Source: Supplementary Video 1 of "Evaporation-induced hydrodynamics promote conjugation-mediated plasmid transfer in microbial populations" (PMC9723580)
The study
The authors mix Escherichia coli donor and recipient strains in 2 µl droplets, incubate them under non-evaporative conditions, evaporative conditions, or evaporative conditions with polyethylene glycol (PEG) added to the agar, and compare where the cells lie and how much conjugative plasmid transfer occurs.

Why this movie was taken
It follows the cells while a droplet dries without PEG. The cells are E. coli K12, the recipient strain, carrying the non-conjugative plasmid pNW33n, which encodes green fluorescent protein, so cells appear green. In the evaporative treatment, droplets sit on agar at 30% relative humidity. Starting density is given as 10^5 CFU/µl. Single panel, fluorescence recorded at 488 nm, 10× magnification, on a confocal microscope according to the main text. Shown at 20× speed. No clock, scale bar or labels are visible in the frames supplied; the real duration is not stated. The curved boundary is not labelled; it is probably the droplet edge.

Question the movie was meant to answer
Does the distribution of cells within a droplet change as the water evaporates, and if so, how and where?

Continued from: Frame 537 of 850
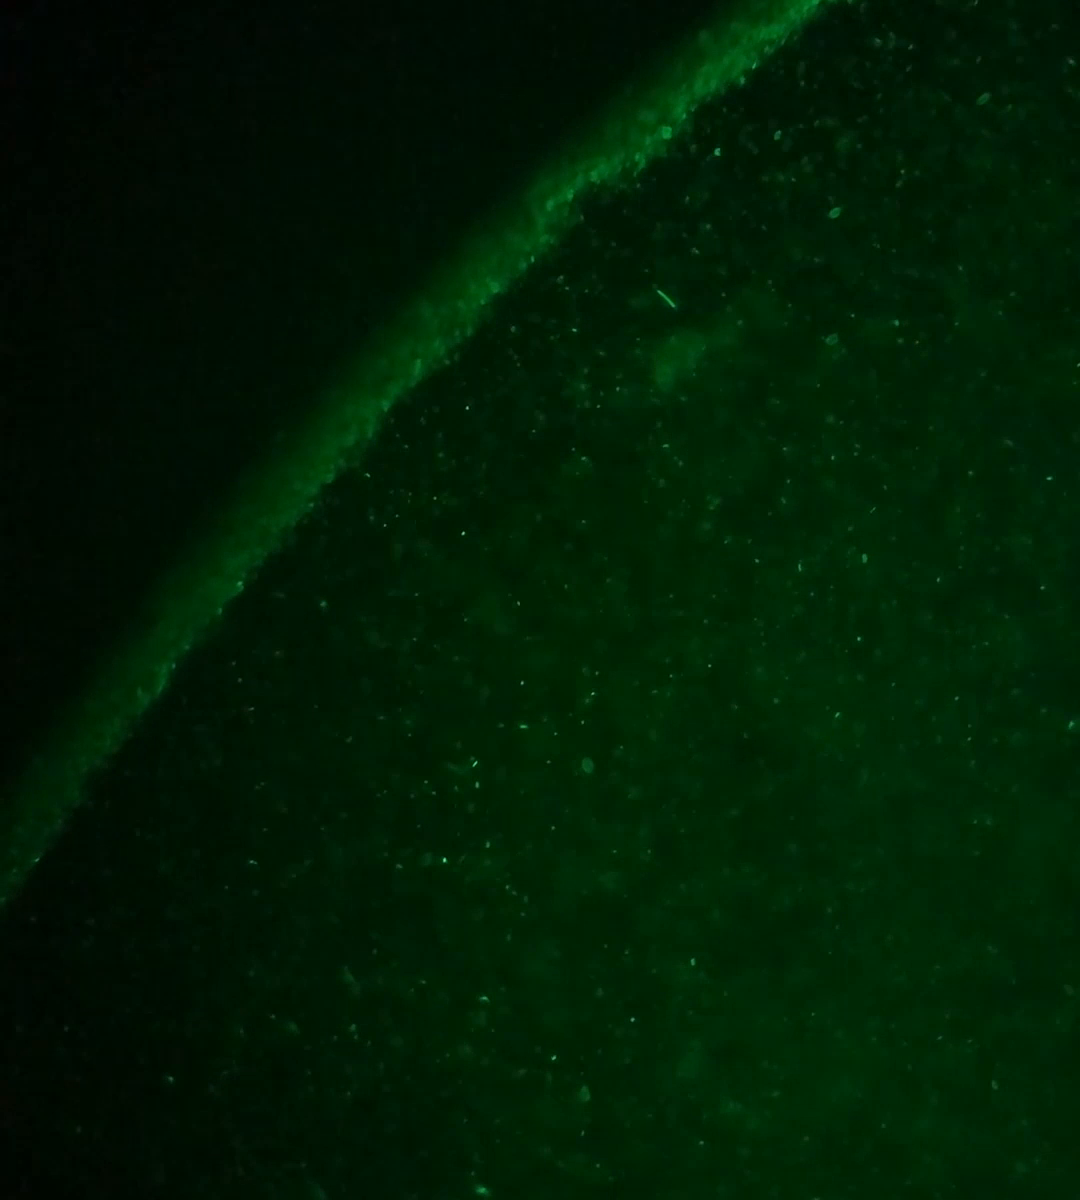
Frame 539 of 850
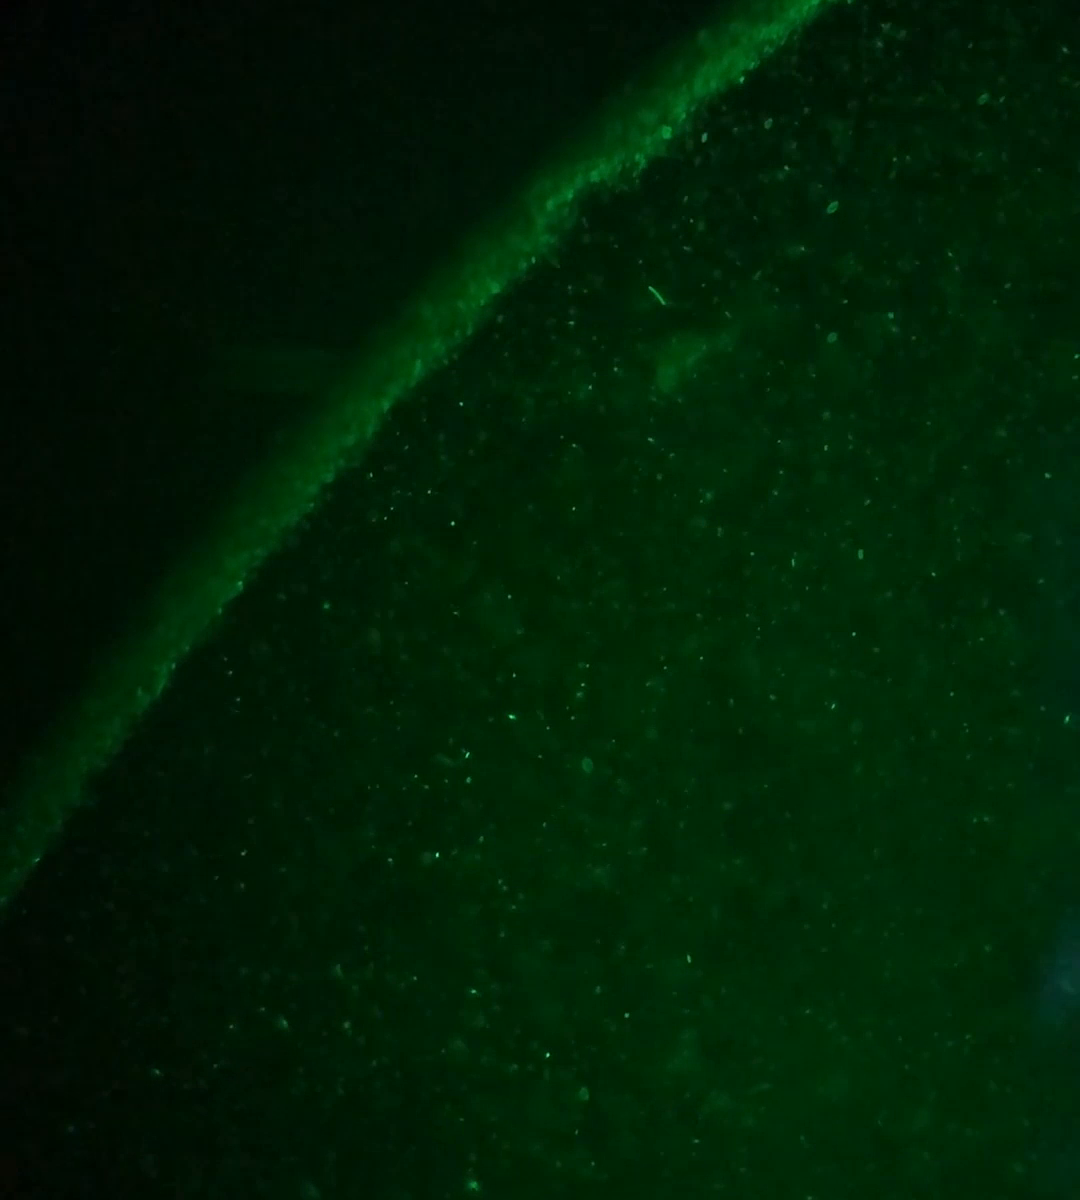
Capillary flow keeps exporting cells, with no change of regime over this very short interval. Free cells widely spread through the interior, including the bright rods deeper in, each take a small step toward the rim, while the interior oval, a cell in the cell-poor strip and those packed in the deposit's inner face stay put. The difference probably reflects adhesion to the agar or very slow liquid beside it.

The filament continues past the raft on its rim side, moving outward and slightly sideways with little further rotation. That extends the curved path seen earlier, so the flow around the raft probably still has a sideways component. The raft itself barely shifts. Its outline looks more elongated and better defined, which argues against its having dispersed, but faint specks also become clearer at the same moment, so renewed video detail could explain both. The rim deposit gains no measurable thickness.

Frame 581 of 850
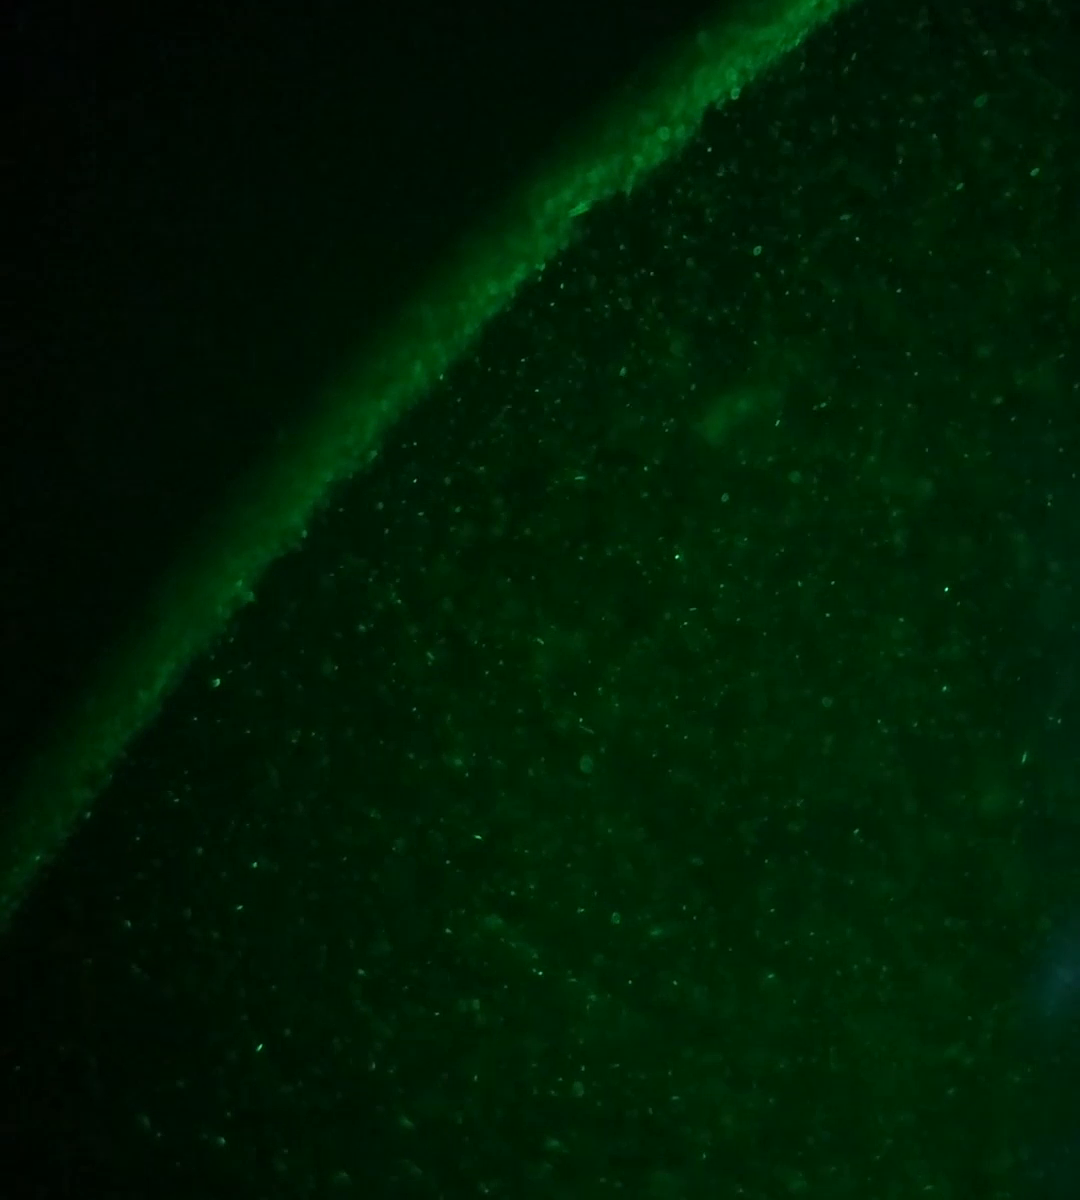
The outward flow now delivers the filament to the rim, and the deposit keeps it. After passing the raft, the filament briefly looks shorter, probably because it tips out of the focal plane, then swings broadside as it meets the packed cells. It soon lies roughly along their inner face and stays there, as expected for a passive rod stopped by a barrier while the liquid drains on past it.

Capillary flow is speeding up. Both ring-like bodies head outward, one probably reaching the deposit, and free cells across the drop now cover more distance per step than at the start of the interval, by about a tenth near the rim and by more in the deep interior. In other drying drops, such late acceleration occurs because the edge loss drains through an ever thinner film. The band has thickened inward, consistent with continued supply.

The raft still creeps inward, staying crescent-shaped although blurred, so dispersal is now less likely than defocus. A faint patch persists on its rim side, perhaps shed or out-of-focus cells. The interior oval remains anchored.

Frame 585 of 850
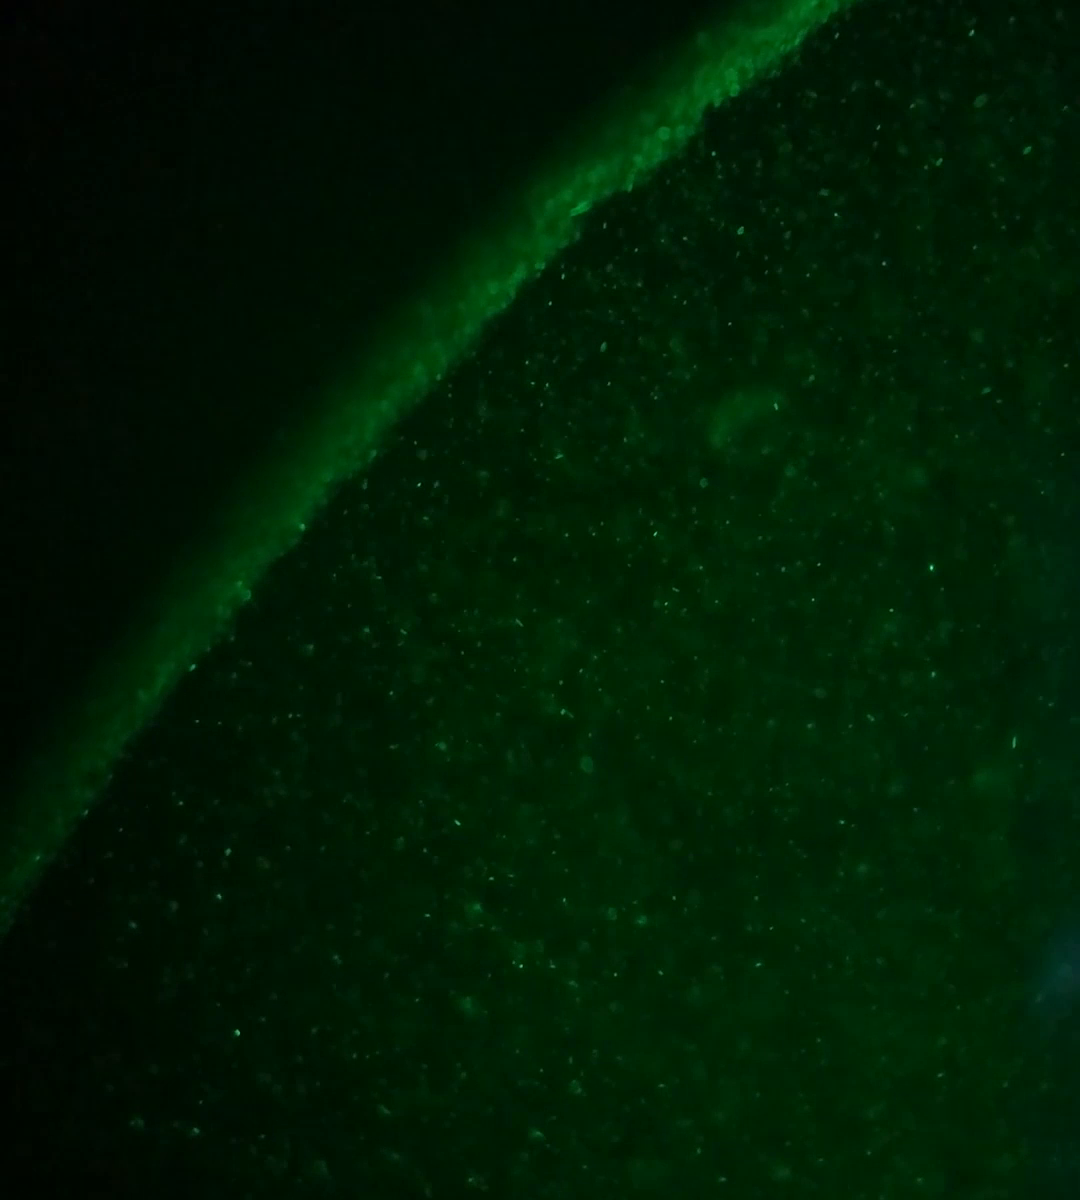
Capillary flow keeps carrying free cells outward across the whole visible interior, and most cover similar distances, including the ring-like body near the raft, though a long rod deep inside covers less. A bright cell in the cell-poor strip reaches the deposit's inner face and nearly stops while others still move, another delivery to the rim. The filament stays lodged, and the interior oval stays anchored.

Free cells far apart lengthen their last step together, but only by some 5 to 10%, so uneven video timing is a likelier cause than a pulse of flow. This small ripple is much less than the sustained rise in speed over the preceding frames, which still points to faster drainage through a thinner film.

The raft barely shifts, but its outline returns as an arch around a darker centre, convex toward the rim. It has therefore probably not dispersed, and cells around a bubble remain plausible, though renewed video detail may sharpen it. A small rod appears to travel along its flank rather than straight outward, consistent with flow deflected around it.

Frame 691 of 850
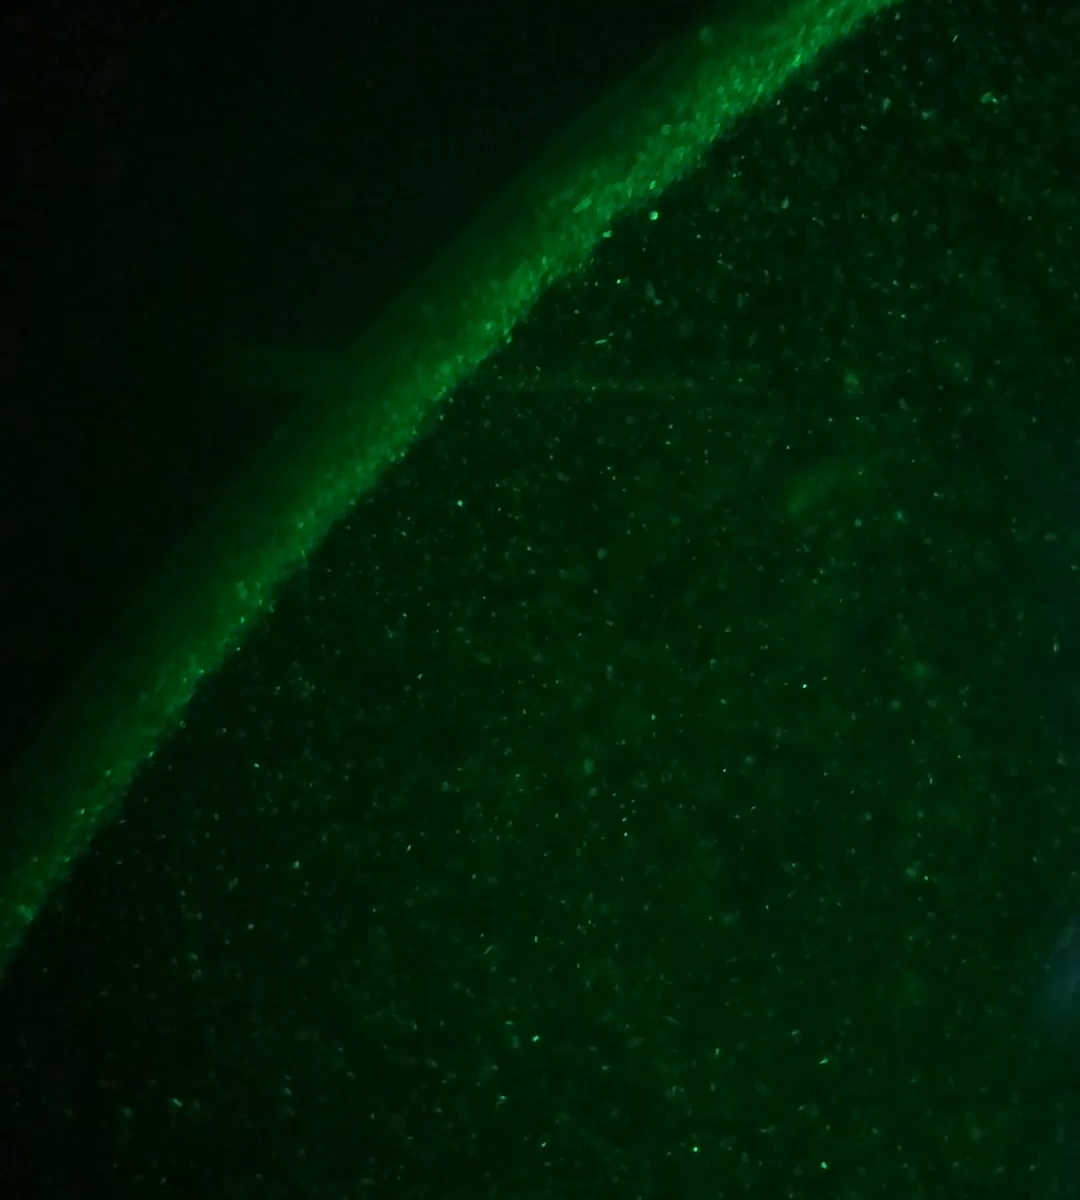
The outward flow now buries the filament within the deposit, making it a natural marker of how the rim grows. The filament stays where it lodged while new cells pack onto its drop-facing side, until it lies clearly inside the band. The deposit therefore grows by adding cells at its inner face, not by sliding inward as a whole. The margin advances along the whole visible rim through most of the interval, only slightly faster at the end.

Capillary flow keeps accelerating: free cells well inside the margin cover about half as much distance again per step by the end. Bright rods and larger bodies cross the formerly cell-poor strip, and some stop at the packed margin. Diffuse interior glow weakens while sharp cells remain, as expected in a thinning film, with bleaching possible.

The raft keeps moving inward against this traffic but slows to less than half its earlier speed, smearing into a faint streak that may be defocused or dispersing. It is no longer alone: a few single cells beside the deposit also drift inward at roughly its pace. That favours a slow inward return flow, probably near the drop's upper surface, over a bubble pushing only the raft. In other drops, surface-tension-driven flow runs inward along the air-liquid interface while outward flow is strongest near the base (PMC5428518). The movie does not resolve height. The interior oval remains anchored.

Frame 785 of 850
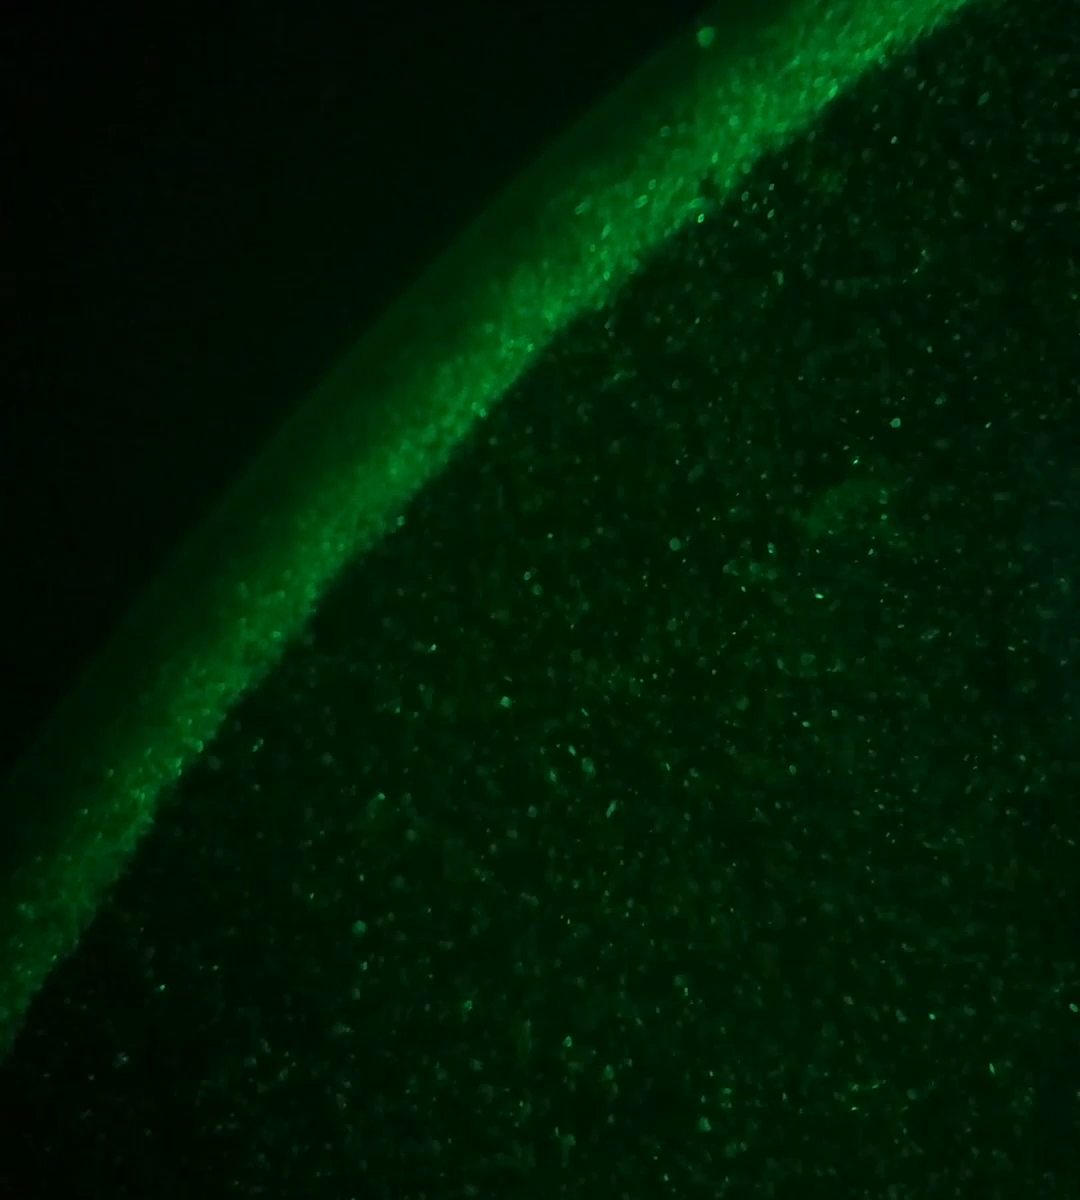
The whole visible rim is accreting cells inward, and the deposit thickens markedly, faster toward the end of the interval, while its outer edge stays pinned. A bright body just inside the margin quickly lodges against it, then stays put beside the buried filament as newer cells pack past both. This second marker strengthens the case for growth by addition at the inner face, probably because capillary flow carries cells into packed neighbours while water drains through or over them.

Deep in the drop, free cells run outward faster than before for much of the interval. Nearer the margin, a growing share of sharp cells only creeps, and this slow zone spreads inward; these cells are probably beginning to drag on the agar as the film thins. Sharp cells remain numerous against weaker diffuse glow, so export is unfinished, though bleaching may add to the fading.

The raft continues to slow and almost stalls, briefly regaining its arch, perhaps because the thinner film now holds it or the flow carrying it weakens.

Late on, a small dark gap opens at the growing margin and persists. A bubble, debris or uneven packing could exclude cells there.

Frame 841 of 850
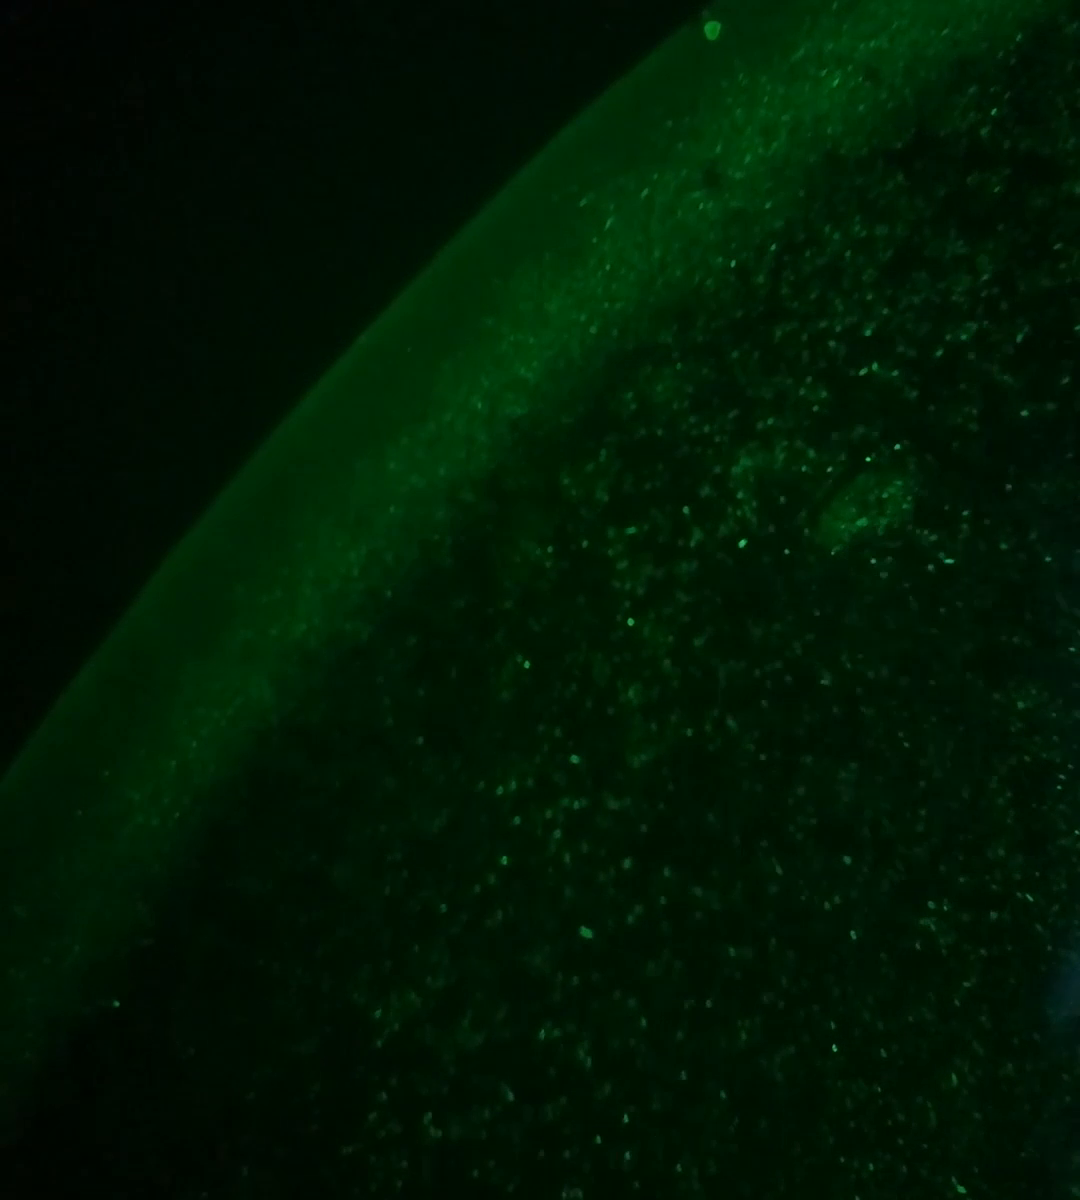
The drop enters its final drying stage: transport toward the rim speeds the deposit's growth and then fails, stranding cells in the interior. At first the band thickens inward about twice as fast as before, burying the dark gap while the outer edge stays pinned. Patches of cells gather just inside the margin, which turns ragged. Then outward motion dies away even in the deep interior, and most free cells hardly move, as expected once the film thins to about a cell's height and cells drag on the agar. Capillary attraction in the last liquid could draw stranded neighbours together, bringing scattered cells close without full transport to the rim.

The whole field sharpens in a single step, so the sudden view of separate cells in the band is refocusing, not cells settling into one plane. It does show the raft's cells as one compact patch, so the dispersal I suggested earlier is unlikely.

In the last frames the deposit dims progressively, starting at one end of the visible rim and spreading along it, while cells deeper inside stay sharp. Cells just inside the dimmed end then begin to fade too. This order fits a drying front that reaches the thin rim first; a focus change would affect the interior at once. Altered scattering or weaker GFP fluorescence could cause the dimming, since no cells stream out of the band.

